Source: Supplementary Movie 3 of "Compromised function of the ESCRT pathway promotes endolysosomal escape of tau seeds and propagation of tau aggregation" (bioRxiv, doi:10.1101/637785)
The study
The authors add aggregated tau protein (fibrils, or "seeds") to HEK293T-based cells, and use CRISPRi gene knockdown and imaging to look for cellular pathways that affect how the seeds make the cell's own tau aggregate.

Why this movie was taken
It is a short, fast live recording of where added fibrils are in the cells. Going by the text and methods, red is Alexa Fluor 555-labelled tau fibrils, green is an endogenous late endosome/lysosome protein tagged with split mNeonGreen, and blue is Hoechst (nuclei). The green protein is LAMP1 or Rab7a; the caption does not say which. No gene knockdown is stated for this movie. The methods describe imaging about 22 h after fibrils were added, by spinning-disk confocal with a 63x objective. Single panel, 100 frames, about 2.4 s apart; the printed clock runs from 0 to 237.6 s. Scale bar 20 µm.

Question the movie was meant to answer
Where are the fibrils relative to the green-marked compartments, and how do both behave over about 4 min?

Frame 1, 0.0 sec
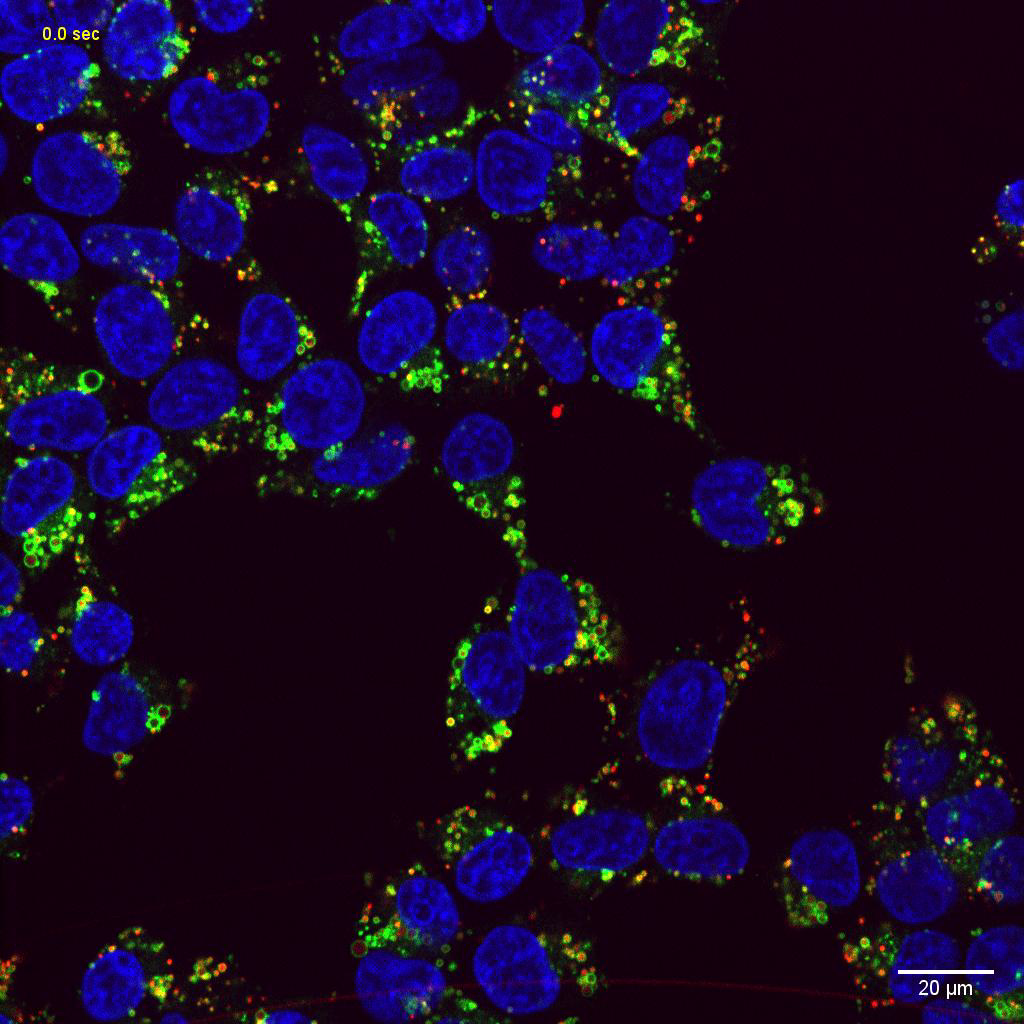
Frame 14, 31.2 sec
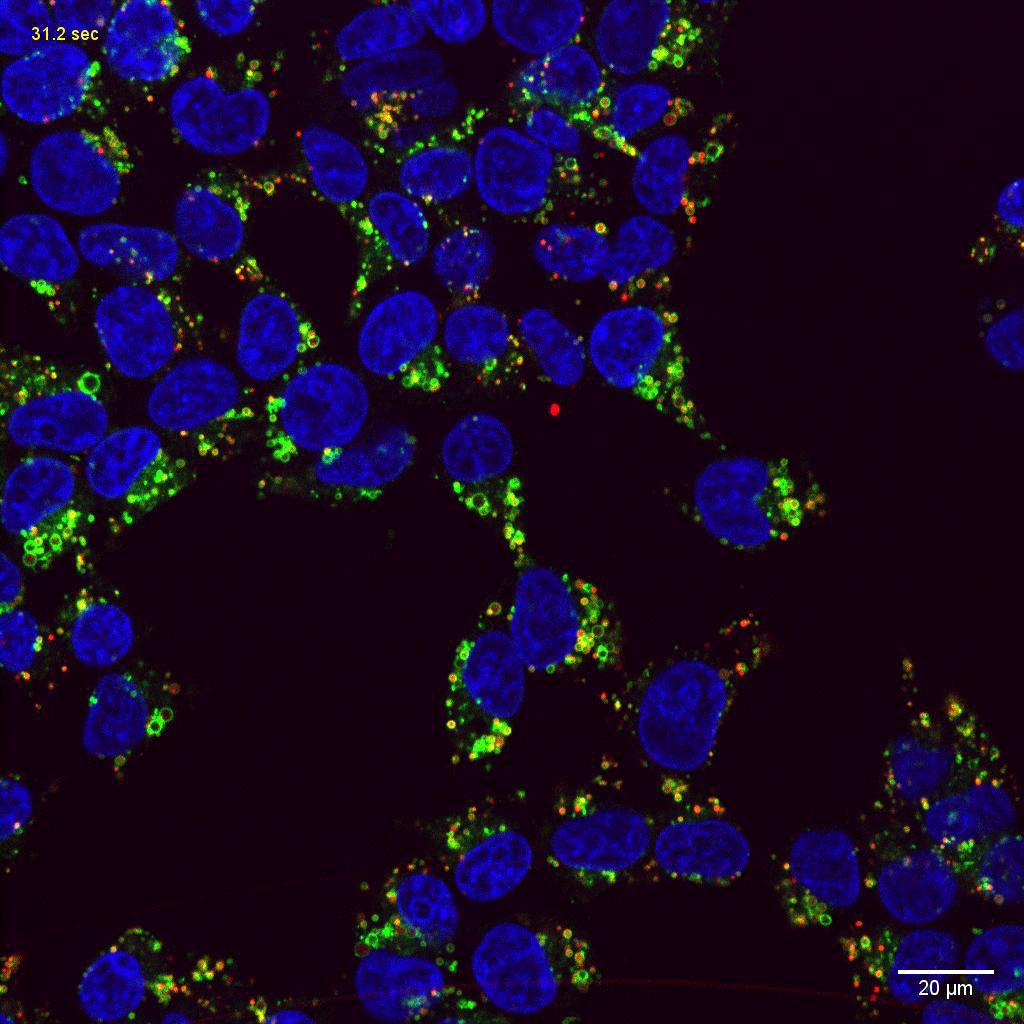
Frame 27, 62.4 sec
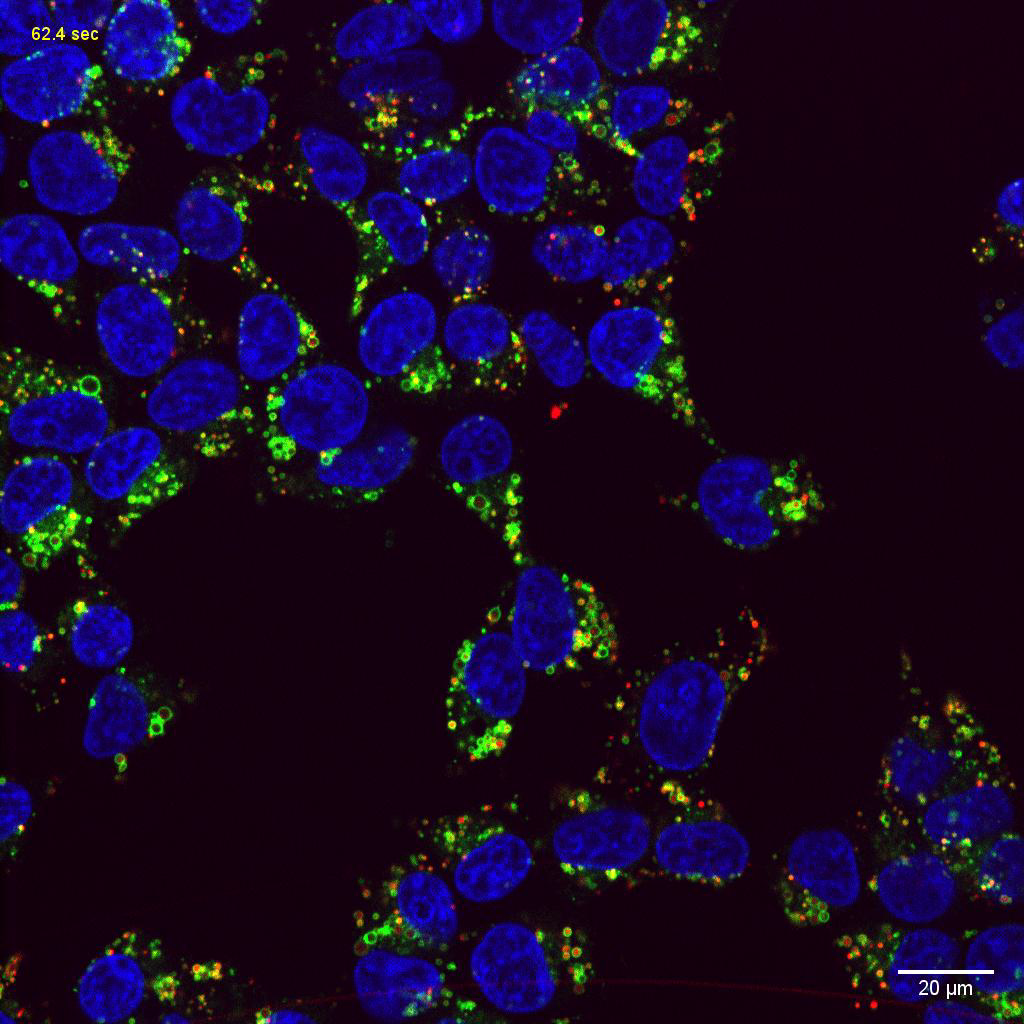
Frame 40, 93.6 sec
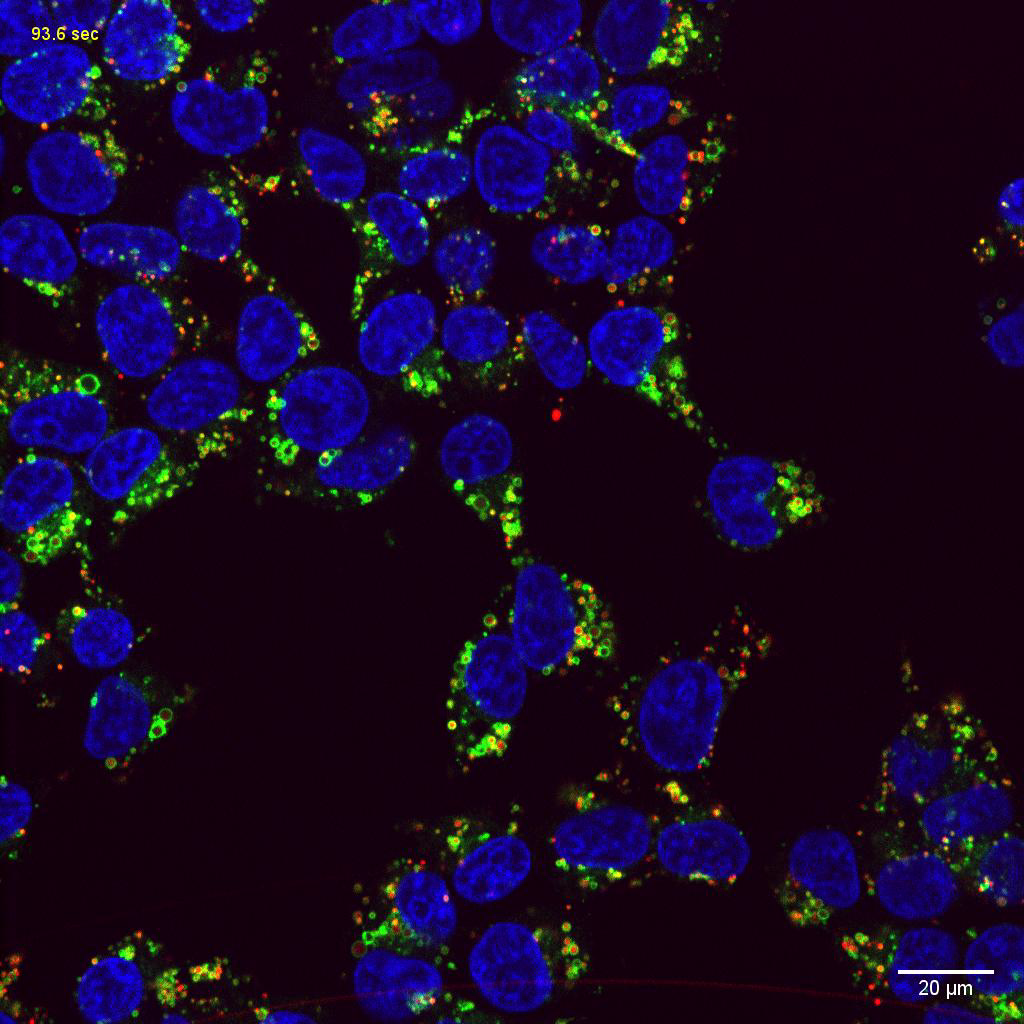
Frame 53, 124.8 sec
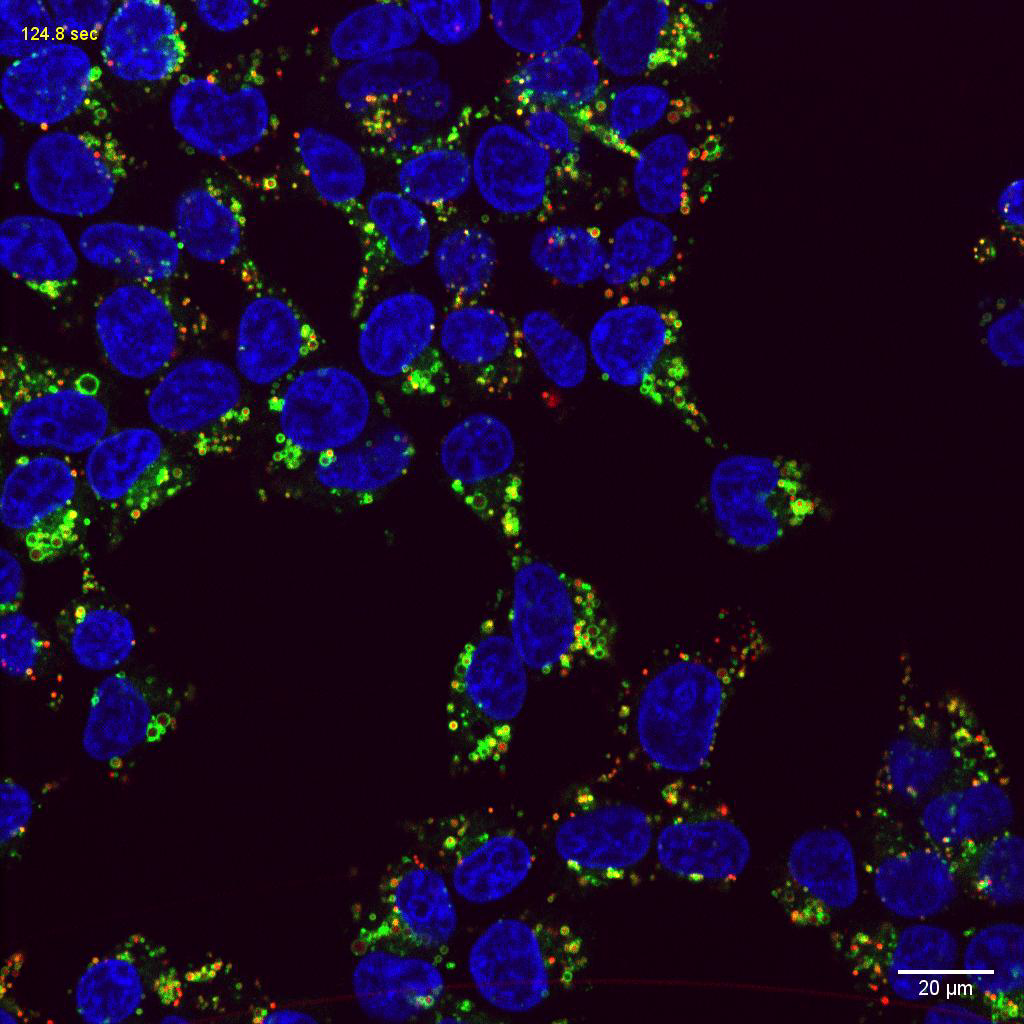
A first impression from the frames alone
Nucleus advances toward its lysosome cluster while fibril puncta appear transiently along the opposite, trailing side. Seen: the nucleus moves about 3 µm toward the cluster lying against its cleft, and the cluster moves much less. On the opposite flank, faint fibril- and marker-bearing puncta are strung out in the first half (for example frames 26-46) and are mostly not seen later. A neighbouring tapering process with marked vesicles lies on that same trailing side. Inference: the cell may be polarised and migrating, centrosome and lysosomes ahead of the nucleus, with a retraction fibre behind. If so, fibril-bearing organelles may be left in or withdrawn from the trailing fibre. Deposition in retraction fibres or migrasome-like structures would be an unexpected route for seeds to leave a cell. Deposition itself is not seen.

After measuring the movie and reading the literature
Cell draws back its trailing tau-fibril vesicles
In one cell, seen once, the nucleus moved about 3 µm while a short string of tau-fibril-carrying vesicles behind it was drawn back to the nucleus within about a minute, with nothing detectable left on the vacated ground.

What cannot be tested comes first. Movie 3 has no membrane or centrosome label, one optical plane and no perturbation. The tail, the migration and any mechanism are therefore inferred, and everything below concerns one event in one cell.

The first reader's observation holds. The nucleus moves 3.4 µm against at most 0.05 µm of stage drift, the most of 26 reliably segmented nuclei. The cluster moves 0.9-1.7 µm. About 2.0 µm of the nuclear shift falls in the 67 s between frames 23 and 51. The trailing nuclear edge moves further than the front, so the nucleus also narrows. Chromatin texture remains recognisable, but its correlation with frame 1 falls from 0.93 to 0.73, so some tilt is possible.

The puncta are bright. A string reaching up to 7.6 µm behind the nucleus shortens onto the nuclear edge between about frames 28 and 46. Some puncta then stay beside the nucleus to the end.

This bears on the shedding idea. From frame 51 no signal above threshold remains on the vacated ground. The same test saw the puncta before, and sees a bright red object elsewhere in every frame. Faint or unlabelled residue would be missed.

The simplest explanation is retraction of a process with its endolysosomes carried back, at about 0.65. Transport along a process that stays in place is the main rival. Several measurements tell against a simple pull from tail release. The nucleus was already moving while the tail tip went outward; nuclear speed peaked about 10 s before inward tip speed; and the nucleus moved 0.7 µm more after the tail had gone. Timing overlaps; cause is not shown.

No other movie is fast enough to repeat the event. In S4, fibril-loaded tapering ends do withdraw. A residue test left 8 persisting specks in 1299 zones in S4, seven in a region with thin bridges between cells and one uninspected. S5 left 6 in 320, uninspected. Deposition there is not excluded.

The parts of the source paper that I read do not mention the event, and Figures 4 and S1 do not show it. Figure S1A appears by eye to show a neighbouring cell pair from this field, labelled Rab7A. The nearest paper opened describes abrupt withdrawal of narrow trailing edges (PMC10881163). What is new is one example of tau-fibril vesicles withdrawn alongside a nuclear step. Its interest is low.

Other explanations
1. Inward motor transport of vesicles along a process that itself stays (about 0.2). For: vesicles move in and out within seconds, and tip signal reached outward before frame 23. Against: the string clears together and none re-enters by frame 100, about 120 s. Needs a membrane label.
2. Puncta leave the focal plane (about 0.08). For: single optical plane; a nucleus that narrows may signal a change in height. Against: inward motion is seen, Hoechst steady, no lateral drift.
3. Puncta belong to the neighbour, or are left on a fibre as migrasome-like deposits, or codec artefact (together about 0.07). The neighbour's taper ends separately at the upper left of the nucleus and stays. No above-threshold residue. Codec blocks affect haze, not bright puncta that move 3-8 µm.
Separate question, nuclear tilt or roll as a material part of the nuclear shift: about 0.15. For: texture correlation with frame 1 falls from 0.93 to 0.73, mostly across the step. Against: it stays recognisable, and 10-frame steps keep 0.86-0.95. A 3D stack is needed.

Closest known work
Nearest opened: PMC10881163 (passages). It describes abrupt retraction of a narrow trailing edge in fibroblasts, often apparently passive on adhesion release. Same: sudden withdrawal of a narrow process. Differs: its own cells are keratinocytes, and the passages read do not deal with lysosomes, fibrils or a nuclear step.
PMC8291706 (opened, passages): alpha-synuclein fibrils shift lysosomes to the periphery, and these transfer to neighbours through nanotubes. Same: fibril-loaded peripheral lysosomes. Differs: alpha-synuclein, neuronal cells, transfer and not withdrawal.
Not opened (abstracts only): PMC5096005, tau between neurons by nanotubes; PMC8487646, Rab7b linking lysosomes to actomyosin; PMC11473597, migrasomes; PMC11790904, two-step somal translocation.
Left as new: only that, in one HEK293T cell, tau-fibril vesicles were withdrawn in the same minute as a nuclear step.

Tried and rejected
Deposition on a trailing fibre: not seen in this 1 event; not excluded for dim or unlabelled material or for other cells.
First residue test in S4/S5 (0 of 1591 and 0 of 236 zones with 20 px or more) was unsafe, because remnants holding green counted as cell. Replaced by checks, which did find specks (S4 42, 8 persisting; S5 51, 6 persisting).
First positive-control box read 0 because it was misplaced; corrected in a check. The control object is bright and also holds green (78 px/frame), so it does not test faint residue; no spots were injected into Movie 3.
S1 viewed for trails: red accumulates widely, so a trail cannot be told from newly settled fibril; not used.
Literature: no exact match for lysosomes withdrawn from a tail together with a nuclear step, in a limited title and abstract search.

